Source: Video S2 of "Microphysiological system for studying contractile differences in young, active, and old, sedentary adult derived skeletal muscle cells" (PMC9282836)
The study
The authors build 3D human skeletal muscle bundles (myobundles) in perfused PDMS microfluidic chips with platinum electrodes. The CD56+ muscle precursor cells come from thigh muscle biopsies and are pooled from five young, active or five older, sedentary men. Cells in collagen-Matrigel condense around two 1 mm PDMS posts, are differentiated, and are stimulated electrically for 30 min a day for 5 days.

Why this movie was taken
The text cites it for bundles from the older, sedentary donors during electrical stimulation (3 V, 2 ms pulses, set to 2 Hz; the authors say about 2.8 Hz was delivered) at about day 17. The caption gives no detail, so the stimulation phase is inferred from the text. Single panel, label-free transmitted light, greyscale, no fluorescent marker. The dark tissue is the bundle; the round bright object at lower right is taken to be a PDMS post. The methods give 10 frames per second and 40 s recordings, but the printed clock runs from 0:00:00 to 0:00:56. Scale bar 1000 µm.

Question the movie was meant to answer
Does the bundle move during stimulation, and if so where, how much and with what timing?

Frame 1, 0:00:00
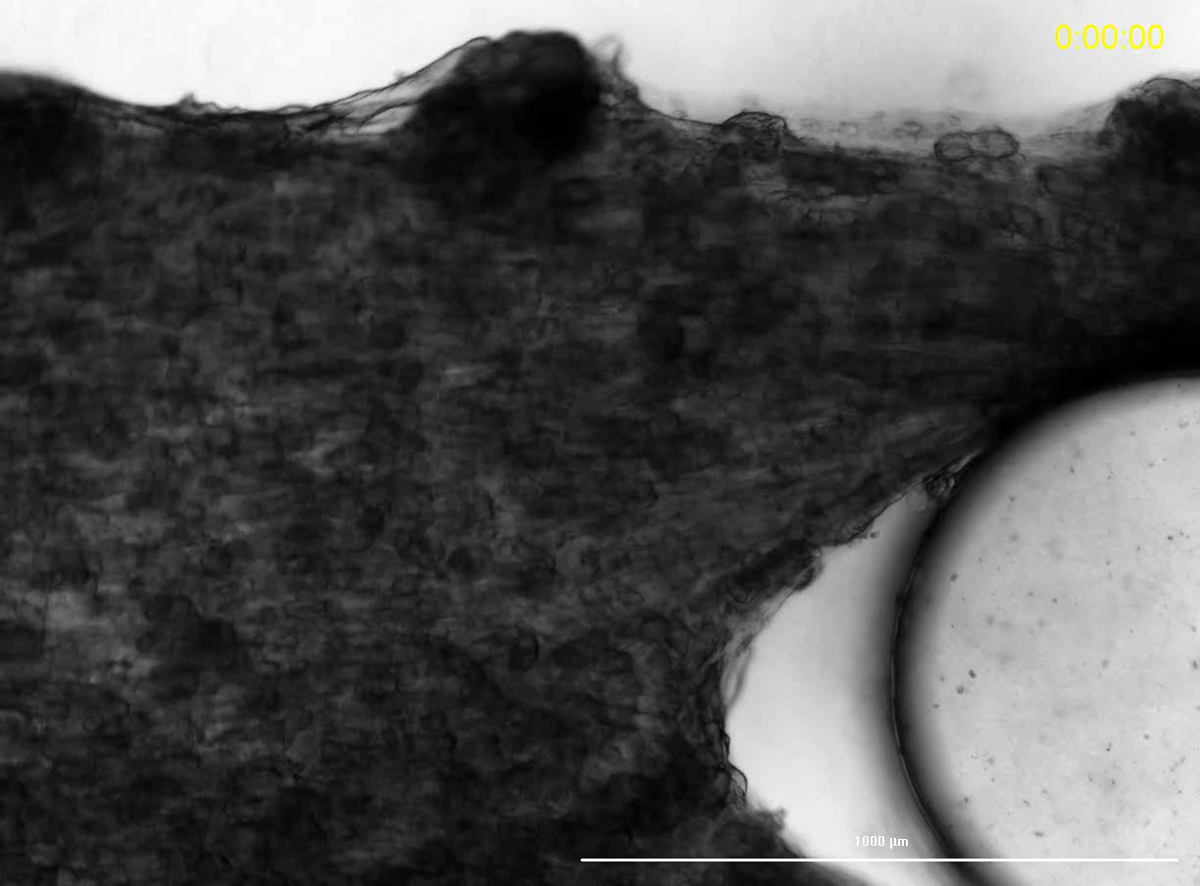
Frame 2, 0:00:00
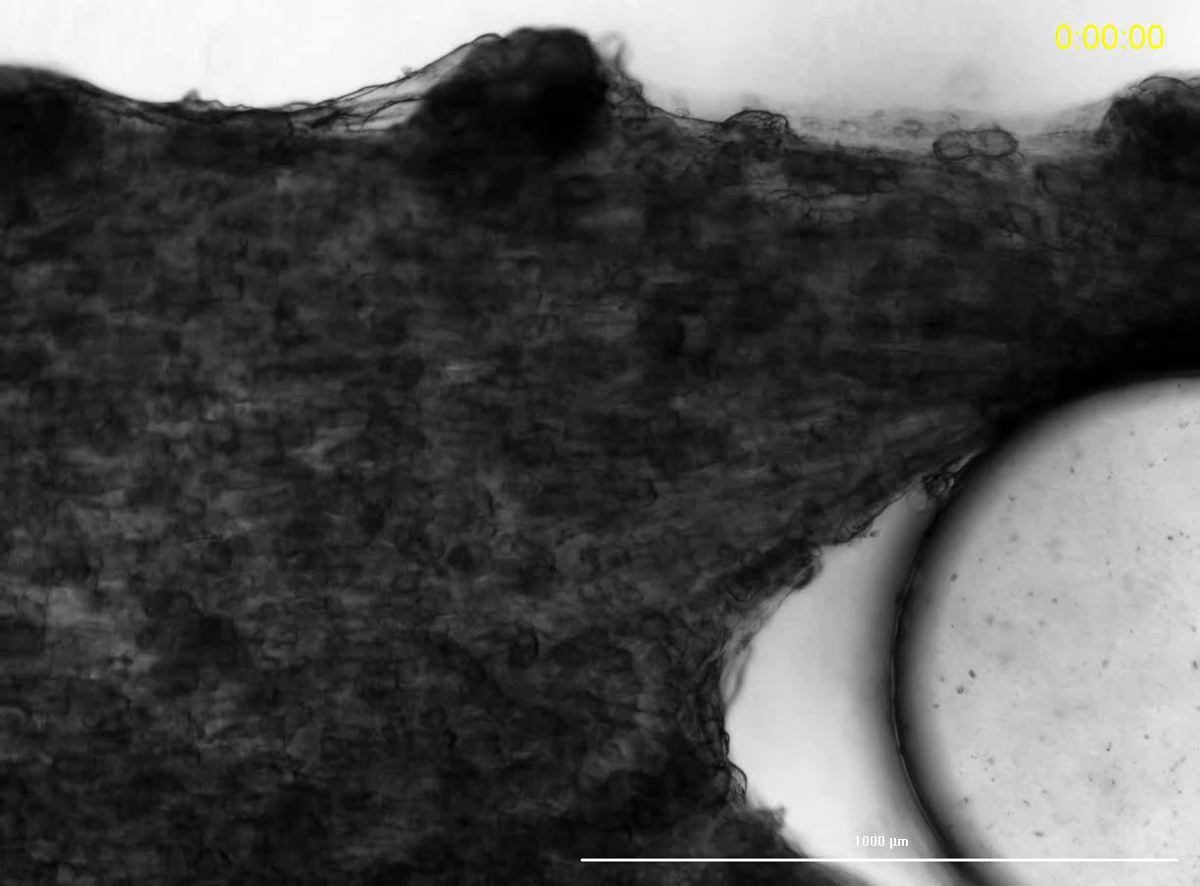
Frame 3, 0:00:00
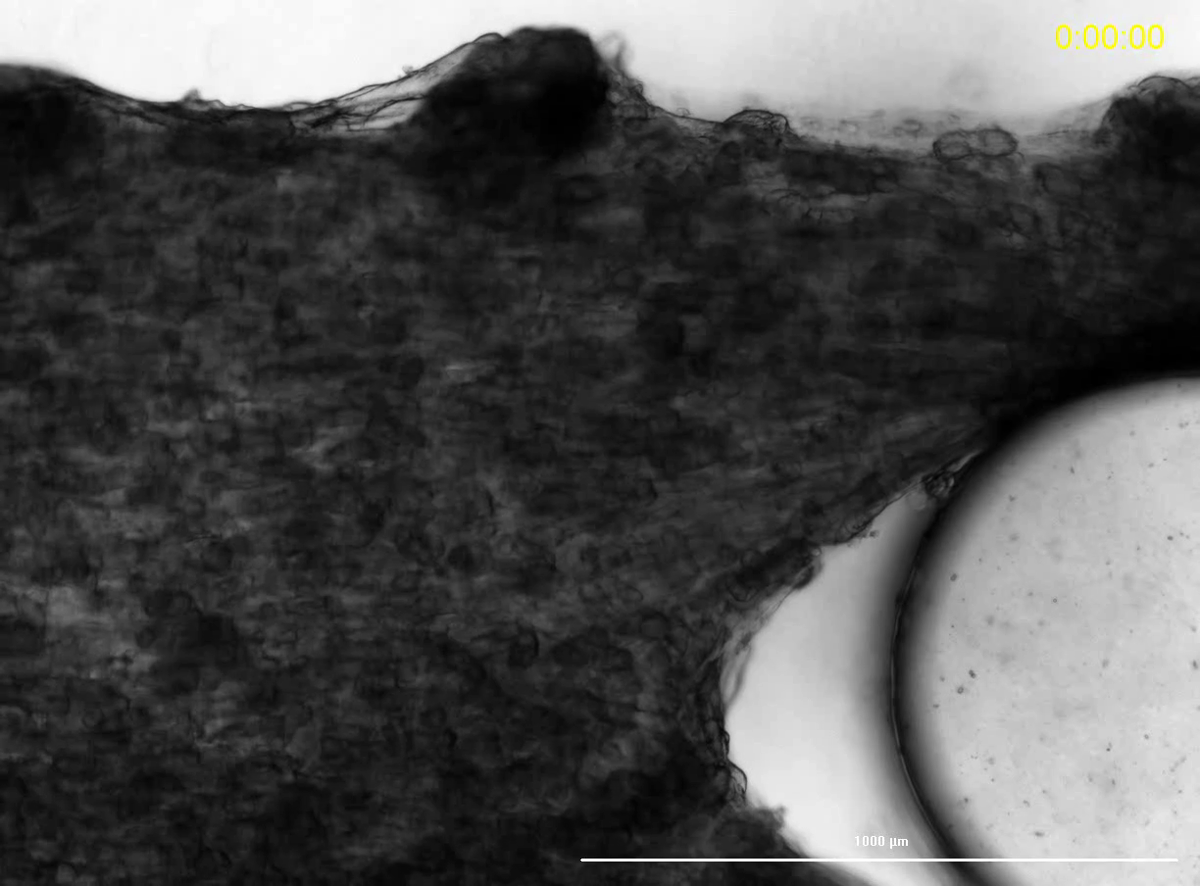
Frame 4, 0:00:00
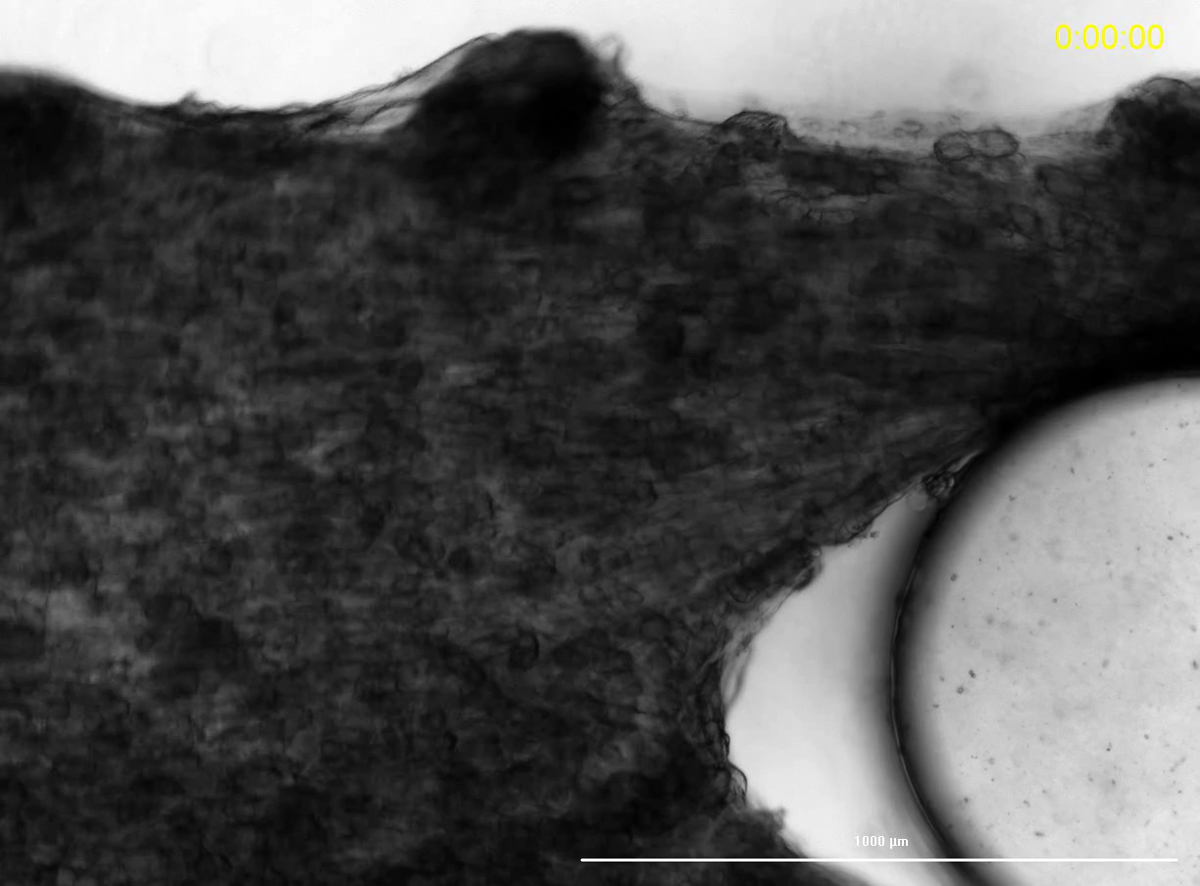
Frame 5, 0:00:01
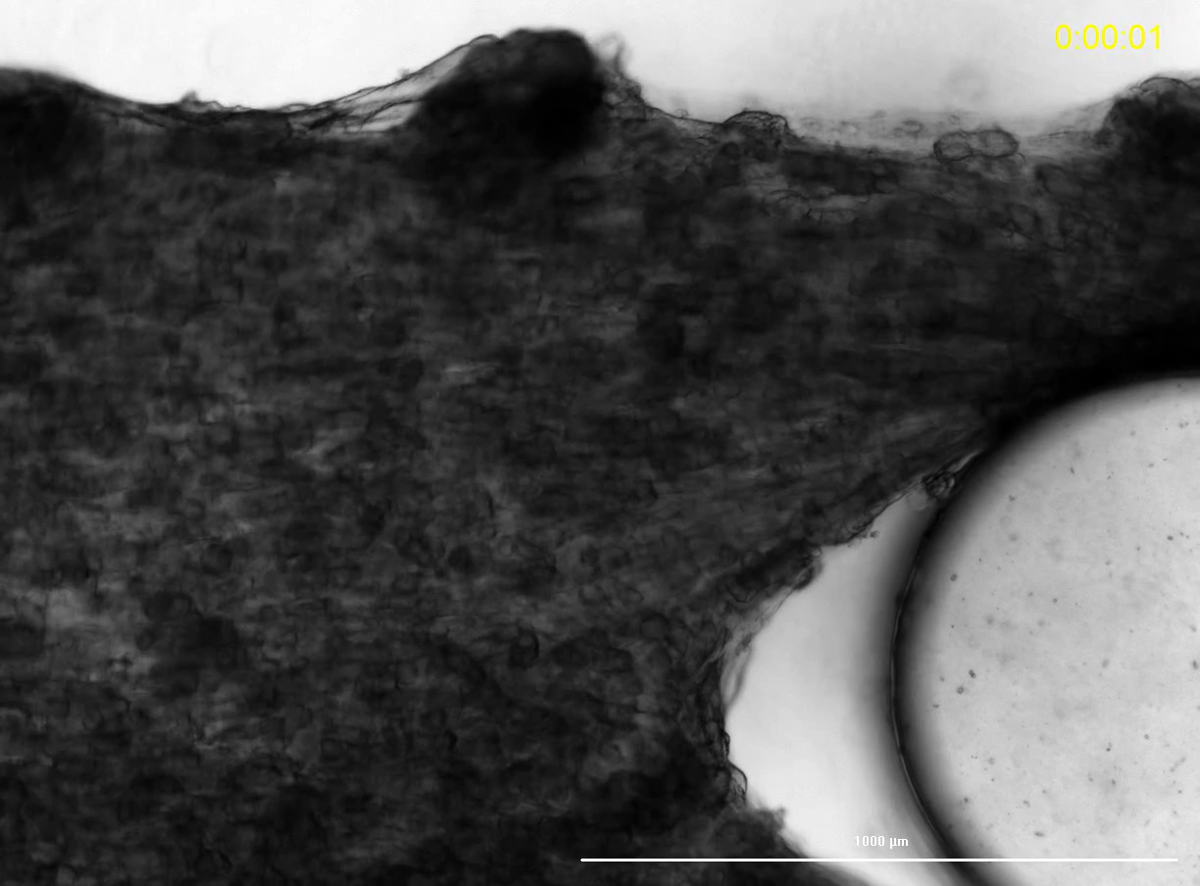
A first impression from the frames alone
The bundle turns and bends about its post with each twitch, instead of simply shortening toward it. Earlier notes recorded two facts separately: inward motion is similar across the bundle's depth and fades toward the post, and the slide away from the post is large at the outer margin (about 8-10 µm) but small in deep tissue (about 2 µm). Together these have the sign pattern of rotation about a pivot near the post, where tissue beside the pivot moves inward and tissue above it slides away. The match is incomplete: the slide also varies along the margin, which adds bending or shear, and tissue on the post moves only 1-2 µm, as if it were gripped. Inference: active pull is uneven across the width or between the two arms of the loop, so part of the twitch becomes torque. A pull from tissue outside the field could look the same. If so, a simple shortening or post-deflection readout would underestimate the work done.

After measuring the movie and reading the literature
Muscle bundle bows sideways with each twitch
With each measured twitch the visible part of one muscle bundle bows sideways by up to about 10 µm while its outer edge shortens in one place and stretches in another; this is not a rigid swing around the post, and the authors' supplement already plots this movie's motion map.

The claim was that each twitch turns the bundle about its post. What would decide the cause cannot be run: the opposite margin is out of view, no marker shows where the muscle is, and there is no unstimulated movie. So torque and 'work done' are untested.

I tracked displacement from rest to twitch peak, in detail for seven beats and on a coarser grid for 53, after checking that the tracker recovers known rotation and known shortening. The two raw facts hold. The strip moves inward almost equally at all depths and less toward the post, 9.8 µm falling to 0.3 µm. The outer margin slides 9-15 µm away from the post while deep tissue slides under 3 µm. The post is still.

A rigid turn does not hold. Tissue at the margin above the post slides up to 7 µm the opposite way. The neck is therefore stretched by about 1.1% while the rim further out shortens by about 0.7%, each in 53 of 53 beats, and the slide grows too slowly with height for a turn in 53 of 53. A turn strains nothing. Yet the first reader was partly right: there is real local rotation, about 0.26° and twice the shear, and in the bulk a rigid motion fits as well as a sideways profile, winning in about half the beats.

A sideways bow is the simplest description. Tissue below the post-to-post axis still moves 7-9 µm the same way in 53 of 53 beats, so motion is not mirrored inside the field. An unbalanced, contractile rim is my inference; an off-centre post or one-sided adhesion could do the same. The authors' simulated electric field looks symmetric.

Video S1 bows the same way in 58 of 59 beats at about one twelfth the size, and its rim shortens in 59 of 59. Its neck is not stretched and its core does not lengthen (10 of 59), so those parts belong to one bundle only.

The source paper already plots this field: Fig. S3A is a frame of this movie and S3C-D its displacement maps, with signs reversed because the reference frame is a contracted one. The text describes axial and inward regions, largest at edges, but not bow, strain or rotation. In cardiac microbundles lateral deformation is the second main mode.

Two side points may matter more. Fig. S3 labels this bundle young, while the text cites the video for old donors, so the videos are probably swapped. By the printed clock the rate is 1.94-1.98 Hz, not 2.8 Hz.

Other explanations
1. Rigid turn about the post: for, 95% of bulk raw motion. Against, strain in rim and neck and rotation mismatch, each 53/53; in S1 it explains 49%. About 8%.
2. Plain shortening or symmetric narrowing: against, about 1% explained and V does not vanish at the axis. Not testable for the whole bundle. About 7%.
3. Passive geometry or one-sided adhesion (off-centre post, tissue caught on pins, curved rim straightening): not excluded; about 30% as the main cause of the bow.
4. Uneven electric field across the width: the authors' simulation looks symmetric about the centreline (Fig. S2); simulation only. About 5%.
5. Stage shake or tracking artefact: against, still post, synthetic tests, match with the authors' maps; under 2%. Out-of-plane tilt of the tissue is untested.

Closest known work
Nearest: PMC9282836 (source, opened): the same movie's displacement maps and the edge/inward description; left as new: strain (rim shortens, neck stretches), the rotation test, and motion continuing through the post axis.
PMC13492994 (opened in passages): cardiac microbundles between pillars; PC1 isotropic contraction, PC2 mainly lateral deformation, motion predominantly non-rotational. Same: a lateral mode in anchored tissue. Differs: cardiac.
PMC10965069 (opened in passages): heterogeneous strain in cardiac microbundles and a warning that averaging hides opposing extension and compression.
PMC10504373 (opened in passages): same chip in space; no displacement result in the passages read.
PMC7190368, PMC4337710: search hits only.

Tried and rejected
Rigid rotation, full rigid motion, isotropic shrinkage, axial plus transverse strain, lateral-only, affine, affine plus Euler bending. My first statement that lateral-only beats rigid motion did not survive more beats: 27/53 in S2, 4/59 in S1. Rim-driven passive core as a general rule: core lengthening fails in S1, 10/59. Margin-to-core delay: none beyond a few degrees. Mid-span from slope extrapolation: unstable. First post-circle fit (radius 235 px) was poor, refit 311 px. Not possible here: whole-loop imaging, staining of the same bundle, an unstimulated control.

